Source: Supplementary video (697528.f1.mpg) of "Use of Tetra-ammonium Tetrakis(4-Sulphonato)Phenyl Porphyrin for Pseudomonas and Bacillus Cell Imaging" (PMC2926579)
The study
The authors test TPPS, a water-soluble anionic porphyrin, as a fluorescent stain for bacteria, using Gram-negative Pseudomonas aeruginosa and Gram-positive Bacillus cereus, and measure cell brightness at different dye concentrations.

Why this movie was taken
To examine the effect of TPPS on living bacteria. An overnight culture of P. aeruginosa (laboratory isolate) was mixed with a minimal amount of TPPS and incubated for 12 hours. Single panel, 512 by 512 pixels. TPPS is the only fluorophore described. The paper's general imaging set-up is an Olympus microscope in fluorescence mode, mercury lamp, 460-495 nm excitation and 510-550 nm emission filters, EMCCD camera, 117.5 ms exposure; that these settings apply to this movie is assumed. The orange shown is probably a display colour; the paper does not explain it. No clock or scale bar is visible, and frame interval and pixel size are not stated.

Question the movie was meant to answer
After incubation with TPPS, what do the P. aeruginosa cells look like and how do they behave, as an indication of viability?

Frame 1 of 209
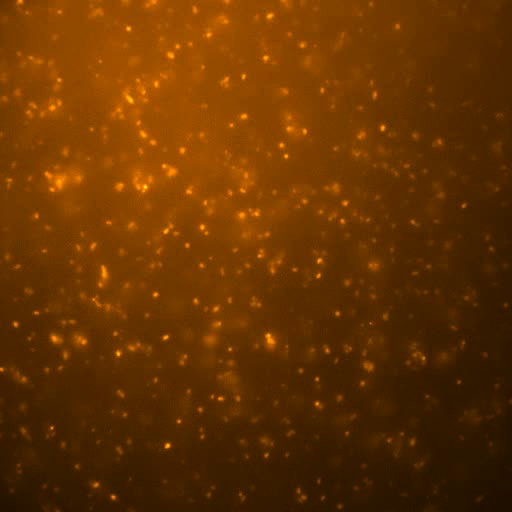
Each bright point or short streak is probably one *Pseudomonas aeruginosa* cell, or a few together, carrying TPPS. This Gram-negative rod has an inner membrane, a thin wall and an outer membrane rich in negatively charged lipopolysaccharide. It normally swims with a single polar flagellum, whose motor runs on the ion gradient across the inner membrane, so directed swimming would show that the cells are still energised. TPPS is also anionic, so the outer membrane should hinder its entry; in *E. coli*, sulfonated porphyrins accumulate less than in a Gram-positive species, and porphyrin retained over long incubations probably sticks to the outer membrane [PMC7698881]. Here it may bind surface proteins or cation-bridged sites, or enter damaged cells. Porphyrins can also generate toxic singlet oxygen when illuminated, though Gram-negative bacteria generally resist anionic ones. The movie asks whether cells still behave as living after 12 hours with the dye.

Here the population is dense and brighter than its background, with many single cells, pairs and some irregular clusters or short chains, which could be adhering cells, recent divisions or chance overlap. Sharp and blurred cells together suggest a suspension several cell layers deep. The surrounding haze probably combines unbound dye, out-of-focus cells and uneven illumination. At this resolution the dye's location within cells is unclear. TPPS emits near 650 and 715 nm in other work (in DMSO) [PMC7698881], so if the assumed 510-550 nm filter was used, it would pass little of that light, and flavin autofluorescence could supply much of the signal. Brightness alone does not establish viability, and one frame cannot show motility.

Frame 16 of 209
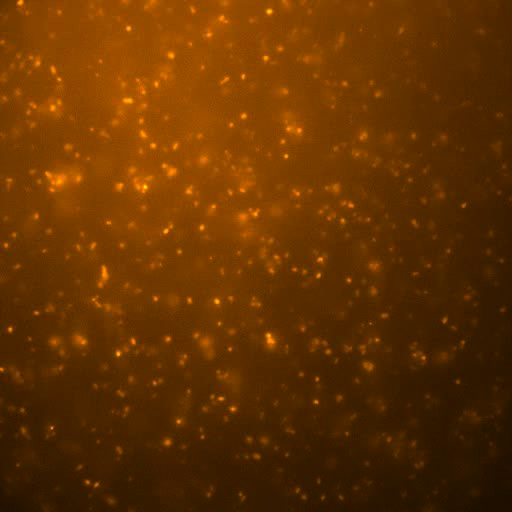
The bacteria now separate into two groups: cells that stay put and cells that move between them. Many single cells, the large irregular clusters and the elongated aggregate keep their positions and shapes, so these are probably attached to the glass or to one another, perhaps through pili, flagella or secreted polymers. They also serve as fixed landmarks, which argues against stage drift.

Among them, other cells change position, sharpen, blur or disappear while new ones come into focus, as expected for unattached cells moving through the depth of the suspension. The changes share no obvious common direction, so bulk flow alone is a poor explanation.

This does not yet establish viability. Dead bacteria of this size also jiggle by Brownian motion, and no cell can be followed along a clear, sustained swimming run here. Without a known frame interval, flagellar swimming cannot be ruled in or out. Cell labelling shows no general fading, so neither marked photobleaching nor widespread dye loss is apparent.

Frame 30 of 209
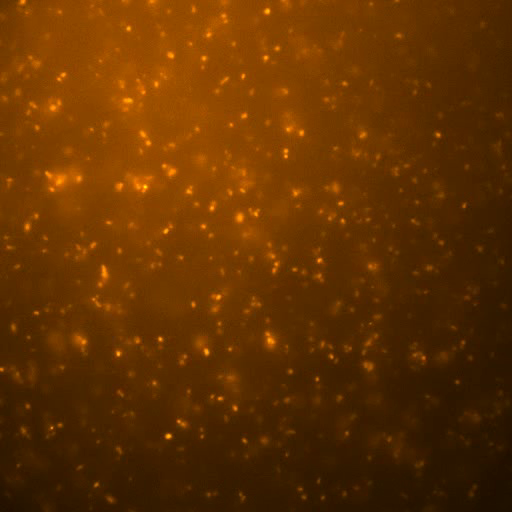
The unattached *P. aeruginosa* cells keep wandering in small steps while the attached ones hold position. In the upper middle, one cell closes on a stationary neighbour over roughly half the interval and then stays beside it. That pair therefore formed by encounter, not division, which weakens division as a default reading of the other pairs; whether the two cells have adhered or only overlap in depth is unclear.

Near the centre, a diffuse cell or small clump sharpens with little sideways shift, while lower down a labelled cell fades from view as its neighbours stay bright. Both fit movement through the focal depth better than dye uptake or loss.

The cells that can be followed shift slowly, typically by less than half a cell-image width from one distinct picture to the next, and by a few widths at most in the interval. Each picture is repeated for two or three frames, so the frame count overstates how often the cells were sampled. If each distinct picture took at least the 117.5 ms exposure, this is far slower than typical *Pseudomonas* swimming (tens of micrometres per second). Brownian motion probably explains most of it, though fast swimmers could be missed. Viability remains unproven.

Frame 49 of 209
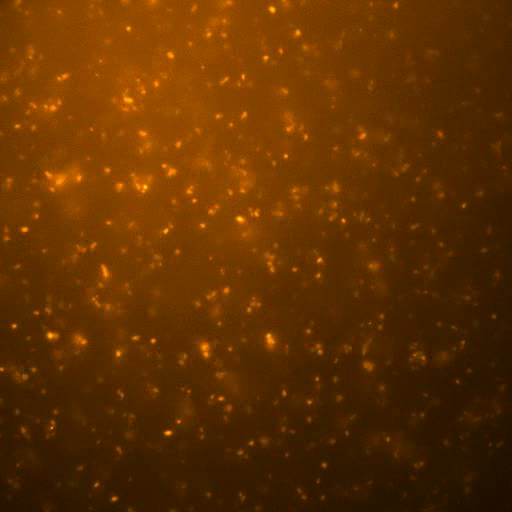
Unattached *P. aeruginosa* cells and small clumps keep moving through the depth of the suspension while the large clusters stay anchored. In the upper middle, the pair that had formed by encounter comes apart: the arriving cell edges away from its stationary neighbour over the middle of the interval, then blurs and vanishes, leaving the neighbour sharp. The two cells had therefore met or overlapped without adhering firmly, as a chance contact would.

In the lower middle, a blurred clump sharpens while the sharp cell beside it fades from focus. Late in the interval a compact lobe sharpens against the clump on that same side, so the faded cell has probably returned to focus, now touching or overlapping its neighbour. Because the two first change in opposite ways, a simple focus shift or general change in dye brightness is unlikely. A second blurred clump, toward the left, also sharpens. Near the centre, a rounded bright cell or doublet becomes oblique with little displacement, probably by tilting or rotating.

All this fits Brownian motion, and I can follow no sustained run. Absence of swimming would not prove death: this mainly respiring species can become immobile in a dense, oxygen-depleted sample, though oxygen was not measured here.

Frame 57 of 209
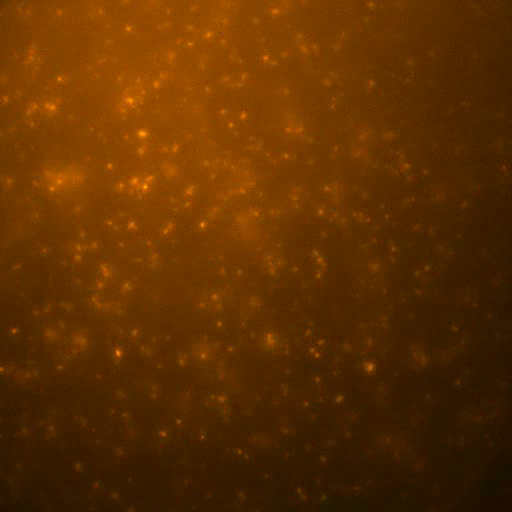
The *P. aeruginosa* cells keep jostling for most of this interval, then nearly the whole population blurs from one picture to the next, which is probably a change of focus rather than a response of the cells. Dye loss, bleaching or lysis would not be expected to strike so abruptly, the haze stays about as bright, and the anchored groups that remain recognisable have not shifted sideways. A few cells, such as one right of the lower middle, stay compact while their neighbours blur, so a different depth is now being sampled.

Before that, a short rod left of the lower middle turns from level to oblique with little displacement, and the two-lobed clump nearby dims in one lobe while the other sharpens. Both fit Brownian tumbling; neither shows propulsion.

The elongated aggregate blurs in place, whereas a cluster above it stays fairly sharp. The stationary groups therefore probably lie at different depths, so my suggestion of attachment to the glass may not cover them all; some may be held by other cells or polymer. Viability remains unresolved.

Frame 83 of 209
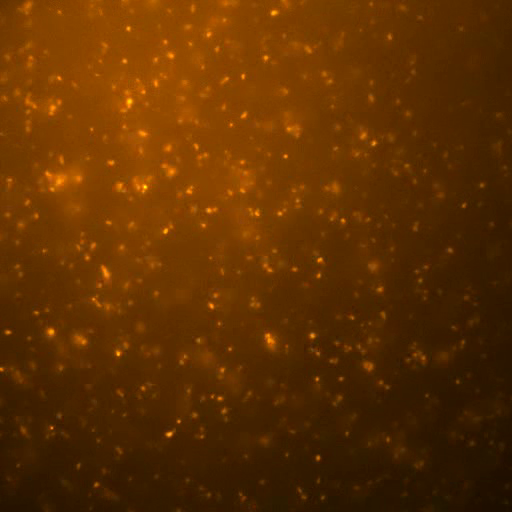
The *P. aeruginosa* population comes through the blurred episode with its dye and arrangement apparently intact. Blurring deepens briefly, then most cells sharpen together, and the elongated aggregate and large clusters reappear in their old places. That quick, shared recovery supports a temporary focus change and argues against lysis, dye loss or a new field. The landmarks' persistence also suggests that adhesion or matrix holds them, though no matrix is visible.

Once focus returns, neighbouring cells again change independently. Left of centre, an oblique doublet becomes nearly level with little displacement, probably by rotating. Below it, the upper member of a vertical pair dims while the lower stays bright, and a diffuse clump near the centre fades among sharp cells; both are probably drifting in depth. This remains consistent with Brownian motion, and no sustained swimming run can be followed. Retained label and intact-looking clusters do not demonstrate living cells, because dead bacteria can keep both shape and dye.

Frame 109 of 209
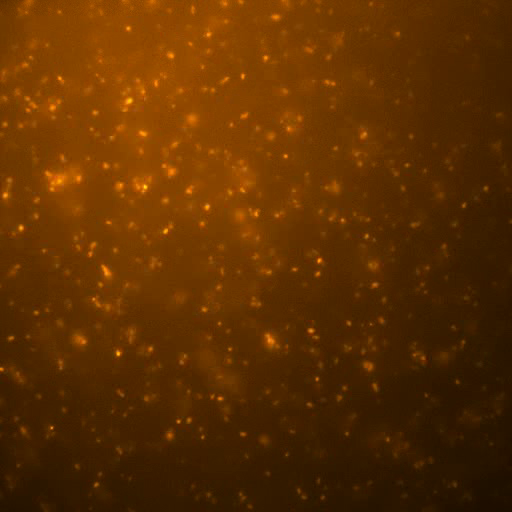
The unattached *P. aeruginosa* cells keep exchanging through the focal depth in both directions, so simple settling is a poor explanation. A bright compact cell or clump at the lower left stays sharp for over half the interval, then spreads into a blur and vanishes. Meanwhile, cells near the left edge sharpen into view and a rounded, diffuse clump appears at the upper left.

Left of centre, a level doublet turns oblique and ends as one compact spot, either because it tips nearly end-on or because one partner drifts away. Below it, the close vertical pair briefly becomes a trio: its upper member brightens and resolves into two touching spots, one of which slips down beside the lower cell, before one fades and the others move well apart. This looks a little like division, but the spots appear within a few pictures without an elongating, constricting parent, so a cell arriving from another depth is more likely.

The large clusters hold their positions, supporting durable adhesion. The rod-like upper part of the elongated aggregate keeps its upper end in place but now leans about 35 degrees from the upright, compared with under 10 at the start. It may be pivoting on an attachment or exchanging cells at its free end. No cell shows a followable swimming run or clear division, so thermal motion remains sufficient and viability untested.

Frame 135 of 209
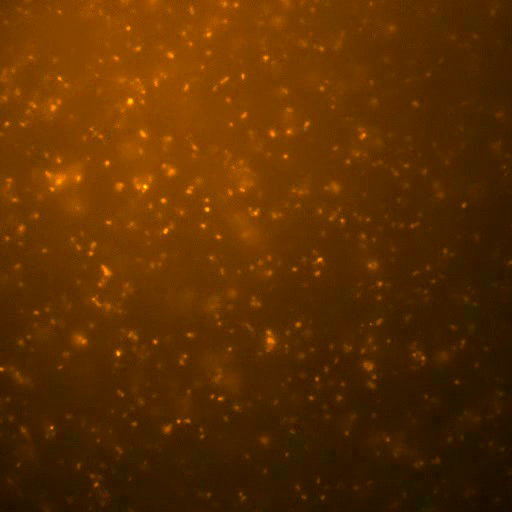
The *P. aeruginosa* suspension keeps rearranging by small, independent movements, and its aggregates now look less fixed at their edges. At the left, the elongated aggregate's rod and the small anchored cell below its lower end stay where they have been since the start. Late in the interval faint signal fills the gap between them, so the aggregate seems to lengthen; a neighbouring cell has probably drifted into the gap or come into focus there.

In the lower middle, the bright clump turns from oblique to nearly upright while its central part stays put: its upper lobe swings over and another lobe becomes visible below. That fits cells loosely tethered to a fixed core, or an exchange of members.

Left of centre, a single bright spot becomes a close vertical pair about halfway through; the upper spot first shows against it and then moves clear, and the two stay paired. An arriving cell or a doublet tilting into view is more likely than division, since no elongating, constricting parent is seen.

Near the centre, one compact clump spreads into haze while a diffuse one above it sharpens, so they are moving separately in depth. No directed run appears; Brownian motion still suffices, leaving viability open.

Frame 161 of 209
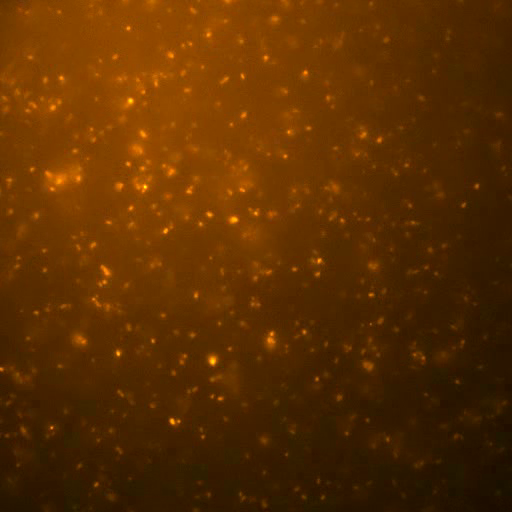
The unattached *P. aeruginosa* cells keep making independent excursions in depth, shown best by a very bright cell or clump in the lower middle. It sharpens out of faint haze early in the interval, stays bright, blurs broadly, then partly refocuses with little sideways displacement, while neighbouring cells stay sharp. That reversal fits diffusion through the focal depth; dye uptake and loss would be unlikely to reverse this way. Its unusual brightness may mean several cells together, or a damaged cell that admitted more anionic TPPS.

Below and beside it, a diffuse clump sharpens and ends close against a neighbour, probably a chance encounter. At the elongated aggregate, the anchored cell below the rod gains a companion: a second compact cell sharpens beside it, the two sit side by side for much of the interval, and then the newcomer shifts up toward the rod's lower end. The aggregate is therefore being visited by a mobile cell, not breaking up. Left of centre, the vertical pair noted earlier loses its clear separation, weakening division as its origin.

The larger clusters remain anchored. With no followable swimming run, viability is still unproven.

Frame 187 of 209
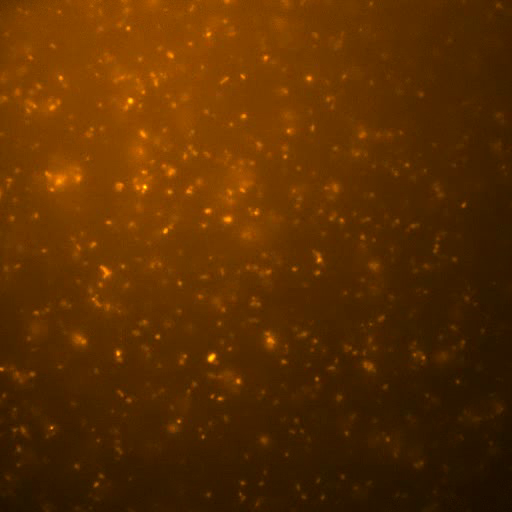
The brightest labelled *P. aeruginosa* cell or clump, in the lower middle, now shows its orientation. After sharpening from a rounded blur into a short rod, it swings through upright to the opposite slant almost in place, rounds off briefly, then returns to that slant. In all it turns by only about 65 degrees. A cell tethered by its flagellum and driven by its motor would be expected to keep spinning, so rotational Brownian motion, perhaps with a loose tether, is more likely.

Near the centre, a bright clump blurs for much of the interval and then sharpens again slightly to one side, while one above it on the left sharpens early and fades. Again, they wander independently in depth without losing dye.

Beside the elongated aggregate, the mobile cell that had come to lie by the anchored lower cell moves above it, crosses the gap and comes to lie against the rod's lower end, giving the rod a bent outline. The anchored cell does not move. The visitor has probably diffused from one neighbour to the other, and may be held by a loose tether, because it stays within a few cell widths. No directed run or division is evident, so viability remains open.

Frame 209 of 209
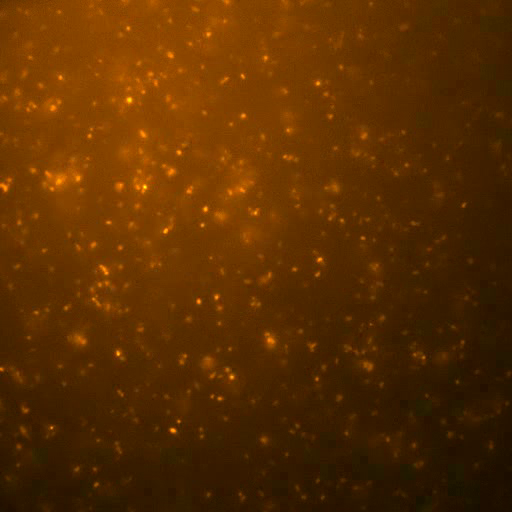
The *P. aeruginosa* suspension ends the movie still rearranging, with unattached cells exchanging in depth around anchored aggregates. The brightest cell or clump, in the lower middle, blurs early and stays diffuse almost in place, so it has probably moved out of focus without bursting. Near the centre, another bright clump stays sharp longer before spreading into haze, while a diffuse clump toward the bottom sharpens and two compact cells appear left of centre late on. These opposite, staggered changes again favour independent diffusion over dye loss.

At the elongated aggregate, the rod and the anchored cell below it persist, and the cell that had lain against the rod's lower end appears to drop back beside the anchored cell, with further spots nearby. That contact was therefore not lasting; a loose tether or chance encounters remain possible.

Overall, the cells look labelled, discrete and often clustered after 12 hours with TPPS. Across the movie the mobile cells' squared displacement grows almost in proportion to elapsed frames and their steps share almost no direction, as Brownian motion predicts. No followable swimming run or clear division was seen. Viability would need a growth or membrane-integrity test, or motility compared with killed cells.

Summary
*Pseudomonas aeruginosa* cells form a dense, fluorescent suspension after 12 hours with TPPS. How this anionic dye associates with the negatively charged outer membrane is not resolved. Times are frame numbers because the interval is unknown; each distinct picture is repeated for two or three frames, about 87 pictures in all.

From frame 1 to 209, two populations coexist. Many single cells and the large clusters hold their positions, probably through adhesion. Unattached cells wander among them, sharpening and fading independently as they move in depth. By frame 30, one cell has come to lie beside a stationary neighbour; by frame 49 it has left again. Another pair becomes a trio around frames 88–99 and then disperses.

Around frame 57 nearly all cells blur together, and by about frame 70 they are sharp again with the landmarks in place, which suggests a focus change rather than injury. The elongated aggregate's rod gradually leans over by about 35 degrees, and from about frame 140 a mobile cell shuttles between the rod and an anchored cell below it. A very bright cell or clump sharpens by frame 161, turns about 65 degrees by frame 187, then blurs by 209. The whole field dims slowly, by about a tenth, probably from bleaching or the lamp. No abrupt dye loss, lysis, division or swimming run could be identified.

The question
The movie answers partly. It shows appearance and movement reasonably well: cells are discrete, variably bright, and single, paired or clustered (frames 1, 49, 209), with anchored cells and small, undirected displacements among unattached ones (frames 1–49, 83–209). The mobile cells' mean squared displacement grows almost in proportion to time and successive steps are only weakly related, so Brownian motion explains what could be tracked.

It does not establish viability. Dead cells also drift, tumble and retain stain, while living cells can stop swimming when attached or short of oxygen. Fast swimmers could also be missed at an unknown picture interval. The frames therefore show neither clear life nor clear toxicity, and there is no unstained or killed control for comparison. Whether the signal is mainly TPPS is also open: its emission peaks near 650 and 715 nm in DMSO [PMC7698881], so the assumed 510–550 nm filter would pass little of it.

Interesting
First, many cells and clusters stay anchored from frame 1 to 209 while neighbours move. This could be early biofilm formation or passive sticking, perhaps altered by TPPS. I am confident of the anchoring, not its cause. Compare dye-free and killed cells, pilus, flagellum and matrix mutants, and stain for matrix.

Second, labelling looks uneven, with one exceptionally bright cell or clump (frames 143–187). It could be several cells, a damaged cell that admitted more dye, or aggregated TPPS. Confidence is low, because depth also alters apparent brightness. Confocal imaging with a membrane-integrity dye and emission spectra, plus an unstained autofluorescence control, would separate these.

Third, the elongated aggregate's rod leans over while its upper end stays put, and a mobile cell visits its lower end and an anchored neighbour (frames 140–209). The rod may pivot on one attachment, or exchange cells at its free end; the visitor may be loosely tethered or simply diffusing nearby. Confidence is moderate for the movements, low for any physical link. Use fast three-dimensional tracking, then enzymes that digest matrix polysaccharide or DNA.

